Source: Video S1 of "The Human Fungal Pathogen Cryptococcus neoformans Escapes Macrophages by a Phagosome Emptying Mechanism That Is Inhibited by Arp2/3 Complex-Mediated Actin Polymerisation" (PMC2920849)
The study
The authors let macrophages take up the yeast Cryptococcus neoformans, which can live inside these cells and leave them without lysing them. They film the cells and study the host actin cytoskeleton in relation to the phagosomes that hold the yeast.

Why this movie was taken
It is part of the first, basic description of actin in infected living cells. The cells are RAW macrophage-like cells (mouse) stably expressing actin-GFP, with no actin drug mentioned for this movie. By the general methods, the yeast is strain ATCC90112 unless otherwise stated, coated with an anti-capsule antibody and given to the cells for 2 h before washing and filming. Left: wide-field fluorescence of actin-GFP (grey; brighter means more actin-GFP signal). Right: bright-field of the same field. One frame every 120 s; 21 frames, so about 40 min if none were dropped. No clock, scale bar or labels are visible in the frames supplied.

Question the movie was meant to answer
How is actin-GFP distributed in the macrophage relative to a phagosome containing Cryptococcus, and does this change over time?

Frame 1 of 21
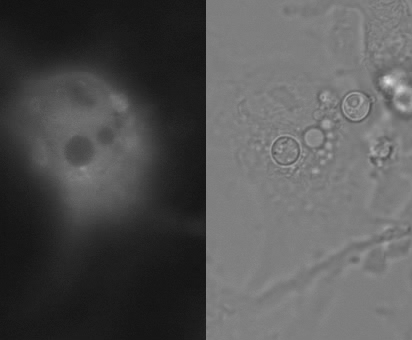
This RAW macrophage holds a Cryptococcus yeast inside a phagosome, and at the moment most of that phagosome has no actin coat. The round, refractile yeast in bright-field coincides with a round gap in the actin-GFP signal, as expected if yeast, capsule and phagosome lumen exclude host cytoplasm. A smaller gap beside it matches a smooth vacuole with no visible yeast. A second yeast lies beside the cell's dim margin, so it is probably outside or only attached.

Actin-GFP reports both unpolymerised actin and filaments, so the diffuse glow largely reflects cytoplasm and cell thickness; only local brightening hints at filament assembly. In phagocytosis generally, actin polymerises beneath the membrane to drive the cup around an antibody-coated particle, then disassembles after closure. With uptake begun at least 2 h earlier, a bare phagosome fits a completed, internalised state.

Two local enrichments stand out: a small spot against one side of the yeast phagosome, and a larger patch near the cell edge, beside small vesicles, possibly a ruffle. One frame cannot say whether the spot is actin assembling on the phagosome membrane or a structure above or below it, since wide-field imaging merges depths. The movie will test whether actin stays absent or returns to this phagosome, a question that bears on how the yeast leaves without lysing its host.

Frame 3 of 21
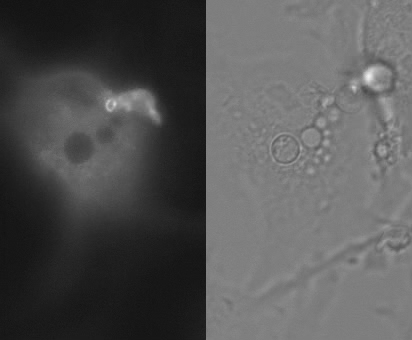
The macrophage has assembled a burst of actin at its edge, while the internalised yeast's phagosome remains bare. The edge patch brightened and became more compact by about 2 min, then by about 4 min extended as an intensely actin-rich, curved protrusion. It overlaps the position of the neighbouring yeast, which now appears only as a faint outline, probably because it shifted out of focus. Antibody on the capsule could engage Fc receptors and trigger a phagocytic cup, but a ruffle that merely meets the yeast would look similar; no closed cup is visible.

At the protrusion's base, actin forms a small ring, much smaller than a yeast, beside the vesicle cluster. It probably surrounds a new macropinosome or a small ruffle fold.

The spot beside the yeast phagosome had gone by about 2 min, so it was transient or moved out of focus. The cell can clearly polymerise actin strongly, so the bare phagosome reflects local control rather than a general inability to build filaments.

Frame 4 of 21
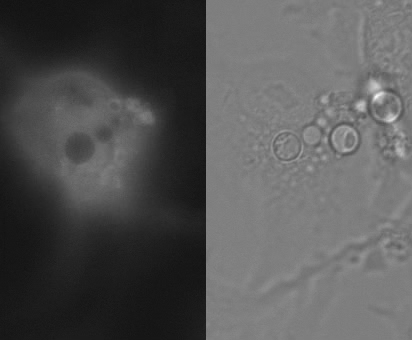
The macrophage has dismantled most of its edge actin within about 2 min: the intense protrusion has shrunk to a few dim patches. Filaments there probably depolymerised faster than new ones were nucleated, although some may have left focus.

The small actin ring at its base has become a round gap with only a faint rim. This strengthens the macropinosome reading: in macrophages, these vacuoles typically shed their actin soon after closing, as phagosomes do.

Two other yeasts are now sharply visible. One lies near the vacuole, and is probably the yeast that the protrusion overlapped, displaced by more than its own diameter; at this interval, its identity is uncertain. It could have been drawn in as the ruffle collapsed or simply drifted along the surface. It makes no clear gap in actin-GFP and has no complete actin cup, so uptake is unproven.

The original yeast's phagosome still has no actin coat.

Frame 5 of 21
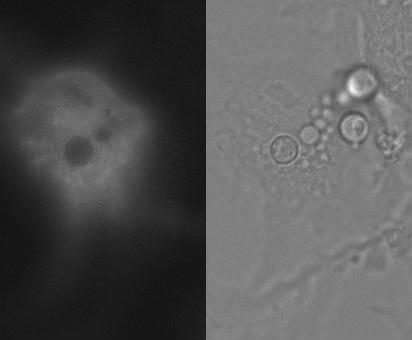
The macrophage has finished dismantling its edge actin burst: the last patches are gone, leaving a smooth, dim margin. The bright phase, from compact patch to protrusion to loss, took between 4 and 8 min, which suits a transient ruffle; a dimmer patch was already there when filming began, so the true start is unknown. If the burst had been an attempt to engulf a yeast, it has left no visible sealed phagosome. Both neighbouring yeasts moved while the internalised one barely shifted. The nearer yeast went slightly outward, toward the dim cell edge, and still makes no gap in actin-GFP, so it is more likely on the surface or outside than newly swallowed.

The probable macropinosome's gap is no longer clear. A smaller dark spot lies slightly further in, which could be the same vacuole shrinking as it moves inward, or another vesicle in the regrouped cluster beside the large vacuole.

The internalised yeast's phagosome remains without an actin coat, so neither the assembly nor the collapse of edge actin spread to it.

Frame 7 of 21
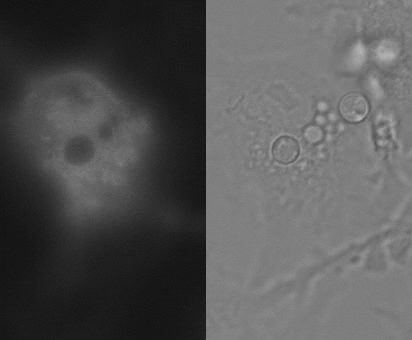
The macrophage keeps the yeast phagosome free of actin, now about 12 min into the movie, while filament assembly continues on a small scale elsewhere. The gaps made by yeast and vacuole persist without bright rims, so the membranes enclosing them are not recruiting enough actin to stand out from the cytoplasm.

At about 10 min, a small actin spot appeared at the edge near the vesicle cluster and was gone by 12 min; it was probably a minor ruffle or brief endocytic structure. A faint curved line of actin near the opposite margin matched a fine line in bright-field, suggesting a thin membrane fold there too. Neither grew into a burst like the earlier protrusion.

The nearer neighbouring yeast slid along the edge, mostly in the first 2 min, and still has neither a gap in actin-GFP nor a cup. Its mobility beside a nearly stationary internal yeast further favours an external or surface position. The farther yeast is no longer sharply visible and has probably left the focal plane.

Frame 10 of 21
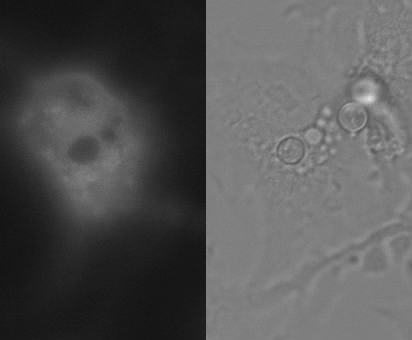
The macrophage still leaves the yeast phagosome without an actin coat at about 18 min, and it builds no new burst at its edge. The phagosome itself is not fixed in place. The yeast moved a fraction of its diameter toward the large vacuole, and its gap in actin-GFP moved with it, which supports the gap being the phagosome. From about 14 min that gap has been elongated away from the vacuole, to about 1.3 times as long as wide, although its area has not grown and the yeast stays circular. The membrane is therefore probably being drawn out on one side, or a small vesicle overlaps it in depth. At about 16 min a small actin-rimmed ring, about half a yeast across, stood in the cytoplasm beyond that side and had faded by 18 min; it was probably a vesicle that briefly recruited actin. Yeast and vacuole remain separate, so no fusion is shown. Slow transport or cytoplasmic flow could cause the shift; there is no actin tail to suggest propulsion.

Outside, out-of-focus rounded bodies, probably yeasts, approached the nearer yeast, and one now abuts or overlaps it. Granular texture beside them may belong to another cell carrying them, with little detectable actin-GFP. The nearer yeast moved only slightly, and the GFP-labelled macrophage formed no cup around it.

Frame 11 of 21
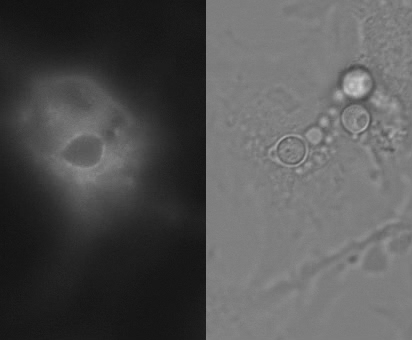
The macrophage's yeast phagosome has swollen and has probably begun to collect actin, about 20 min into the movie and for the first time. Within about 2 min its gap in actin-GFP grew by about a third in area, while the yeast inside and the vacuole beside it kept their size. The gap is now a teardrop pointing away from the large vacuole, and bright-field shows a matching clear space around the stationary yeast, with a small body in the pointed end. A vesicle fusing there would add membrane and fluid, or water may have entered the lumen. Cryptococcal phagosomes in macrophages are known to become permeable [PMC5900056], but nothing here reports leakage.

A thin, nearly continuous rim of actin-GFP borders the enlarged gap and is faintest at the pointed end. New filaments nucleated on the cytoplasmic face of the phagosome membrane would produce this. The gap's interior also brightened, as expected if some actin lies above and below it. The gap's sharper edge could come partly from a focus shift, so persistence will matter. Swelling and rim appeared in the same interval, so their order is unresolved.

The yeast remains enclosed, so this is not expulsion. Waves of actin assembly on already sealed phagosomes are known from other particles.

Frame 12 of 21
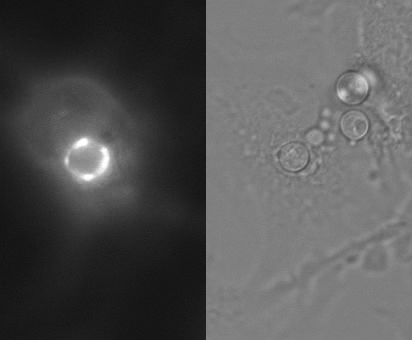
The macrophage has surrounded the yeast phagosome with a dense actin shell within about 2 min, confirming that the faint rim at 20 min was probably the start of assembly. Actin-GFP now far outshines the cytoplasm around the whole gap. It is concentrated in several patches, with the longest arc facing the vesicle-rich cytoplasm below the large vacuole and a thinner stretch nearest the vacuole itself. This suggests nucleation at multiple membrane sites, probably of branched Arp2/3 filaments. Cytoplasm away from the shell dimmed by about a tenth while the background outside the cell did not, which fits actin drawn from the soluble pool.

The phagosome rounded up as actin accumulated, and the outline traced by the shell is about a sixth smaller than the rim was, although bright-field still shows a small body at the former point. The shell may have squeezed the loose membrane inward, or the membrane may have relaxed independently. The yeast shifted by about a quarter of its diameter with the ring and remains inside, so this is neither expulsion nor fresh uptake from outside.

Neither the adjacent vacuole nor the neighbouring yeasts gained a comparable coat, so the trigger is local to this phagosome. Whether the shell contains the yeast or prepares its exit remains open.

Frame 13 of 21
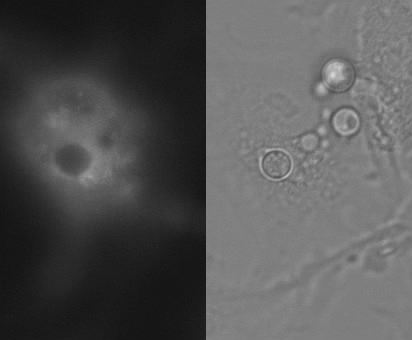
The macrophage has dismantled almost the whole actin shell within about 2 min, and the yeast is still inside. The phagosome is again a dark, round gap, with only a weak actin patch on its lower side, toward the vesicle-rich cytoplasm. Focus changed slightly, but so bright a shell should still have left a blurred glow, so filament disassembly is the better reading. The gap's interior also darkened, suggesting that its earlier glow came from actin above and below the yeast, as in a three-dimensional cage. From faint rim to loss took about 4 min, and no more than 6 min, so this was a transient flash. The cytoplasm has regained about half the brightness it lost, which fits subunits returning to the soluble pool.

The phagosome did not return to its earlier size. Its gap is still about a fifth larger than before the swelling, and a clear space surrounds the yeast, so the flash did not undo the enlargement.

Yeast and gap moved together by about two-thirds of a yeast diameter, away from the vacuole and the side that had carried the longest actin arc. Asymmetric actin could have pushed the phagosome, but the vacuole itself moved the same way by about a quarter of that diameter, so cytoplasmic flow explains at least part of it. This flash did not end in expulsion.

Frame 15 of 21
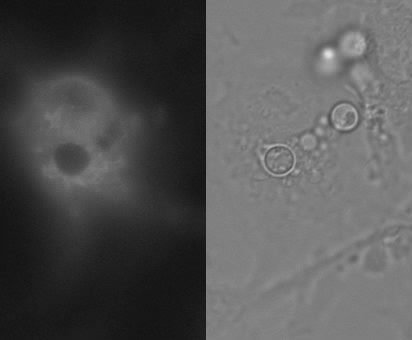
The macrophage leaves the yeast phagosome without an actin shell through about 28 min, so the flash has not been followed by an immediate second round. The weak patch left on its lower side spread into dim, mottled actin by 26 to 28 min. This probably reflects short-lived filaments among the vesicles there, though sharper focus may make the texture clearer. The yeast slid back by about a fifth of its diameter by 26 min and then nearly stopped, so the large displacement belonged to the end of the flash.

The phagosome stays enlarged, with a clear space around a yeast of unchanged size, and is changing shape again. By about 28 min, its bright-field outline is drawn into a point on the side away from the large vacuole, with a small body inside, while the yeast stays round. This resembles the teardrop at flash onset, but now no actin rim accompanies it. A dense coat is therefore not needed to hold either the shape or the larger volume; vesicle fusion or membrane pulling remains possible.

Outside, the blurred yeasts separated and moved away. The nearer yeast moved only slightly, with only faint actin-GFP beyond it and no cup, so uptake is still unsupported.

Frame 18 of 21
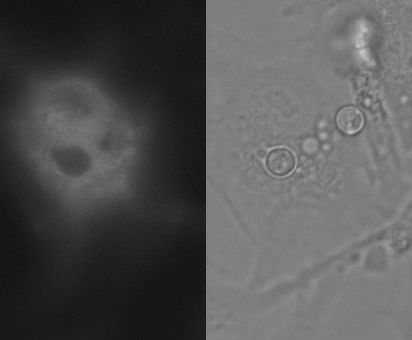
The macrophage reshapes the yeast phagosome without building another actin shell. Between about 30 and 34 min, its actin-GFP gap became a teardrop pointing away from the large vacuole, matching the bright-field point that holds a small round body. Cytoplasm is therefore excluded from the pointed end too, as expected from a vesicle docked on or fusing with the phagosome, or from membrane pulled outward. The shape has lasted several minutes with no bright rim. A similar teardrop accompanied the flash's onset, so deformation alone is evidently not enough to trigger assembly.

Below the phagosome, the mottled actin was briefly spotty at about 30 min, then smoothed out by 32 to 34 min, consistent with filament turnover, although focus may contribute. The faint actin-GFP extension beyond the cell edge near the outer yeast also disappeared, probably by retraction, leaving a rounder margin.

That yeast stayed almost in place, with the neighbouring cell's granular material now abutting it. It still has no actin-GFP cup.

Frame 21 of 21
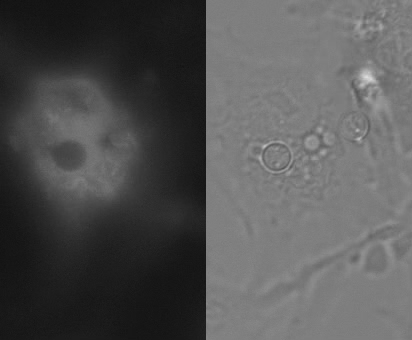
The macrophage ends the movie at about 40 min with the yeast still enclosed and no second actin shell, about 16 min after the last shell had gone. The phagosome has kept most of its enlargement, so the swelling outlasted the actin by all of that time. Its gap in actin-GFP became rounder by about 38 min, leaving only a faint dim extension, yet bright-field still shows the small body beside the yeast. Cytoplasm may now partly surround that body, as expected for a vesicle docked on the phagosome rather than fully merged, though a small focus change could also hide the point.

Actin beneath the phagosome became mottled again at 38 to 40 min without spreading around it. Beside the large vacuole, one vesicle looks larger at 40 min, perhaps through fusion of smaller ones. The outer yeast shifted slightly, probably leaving focus, and never gained an actin-GFP cup.

Actin is therefore usually absent from this phagosome, apart from one observed transient shell; two-minute sampling could miss briefer ones. Because the yeast remained inside, the flash may have delayed exit or been unrelated to it; this movie cannot decide.

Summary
This macrophage holds a *Cryptococcus* yeast in a phagosome and controls actin assembly separately at the cell edge and around that phagosome. Actin-GFP reports both soluble actin and filaments, so only local brightening suggests assembly.

From 0 to 18 min the phagosome was a gap in the signal with no coat, fitting closely around the yeast. Meanwhile the cell edge built an intense actin protrusion, probably a ruffle, peaking near 4 min and gone by 8 min. It left a small vacuole, probably a macropinosome, but no engulfed yeast.

At about 20 min the phagosome swelled by about a third in outline area into a teardrop, and a thin actin rim bordered it. By 22 min it had a dense, patchy shell, probably new filaments nucleated on the phagosome membrane, while the rest of the cytoplasm dimmed by about a tenth, as if supplying the actin. By 24 min only a weak patch remained below, and yeast and phagosome had moved together. No second shell was seen through 40 min, although the teardrop shape returned around 28 to 34 min. The phagosome stayed roughly a fifth larger than before the flash, and the yeast stayed inside throughout.

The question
Actin-GFP is diffuse in the cytoplasm and excluded from the phagosome, which lacks an actin coat in most frames (for example 1, 5 and 21). The distribution does change: a rim appears in frame 11, a bright shell surrounds the phagosome in frame 12, and it is nearly gone in frame 13, a flash lasting no more than 6 min.

The movie answers the descriptive question clearly for this one phagosome. It answers only partly for the infection in general: one cell and one flash give no frequency, and two-minute sampling could miss shorter events. It does not show what triggers the flash, or whether it prevents exit.

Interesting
1. The phagosome swelled as the flash began and stayed enlarged after the actin left. In another movie of the same study, filmed every 30 s, a phagosome enlarged abruptly between two frames, one to two minutes before its shell became bright. Swelling may therefore come first; vesicle fusion or water entry through a damaged membrane could cause it. The small body at the teardrop's point may be a docked vesicle. Confidence in the swelling is high, in the cause low. Test: image membrane, a luminal dye and actin together in 3D every few seconds.

2. The phagosome moved about two-thirds of a yeast diameter away from the side that had carried the longest actin arc, as the shell disappeared. Asymmetric actin might push it, but the nearby vacuole moved the same way by a smaller distance, so cytoplasmic flow contributes. Confidence in a link is low. Test: track many flashes against nearby vesicles, and inhibit Arp2/3.

3. The shell formed on the yeast phagosome but not on the adjacent large vacuole, so the trigger seems local. Membrane identity, cargo or membrane damage could differ. Confidence is moderate for selectivity, low for cause. Test: compare live yeast, killed yeast and antibody-coated beads, using phosphoinositide and membrane-damage reporters.

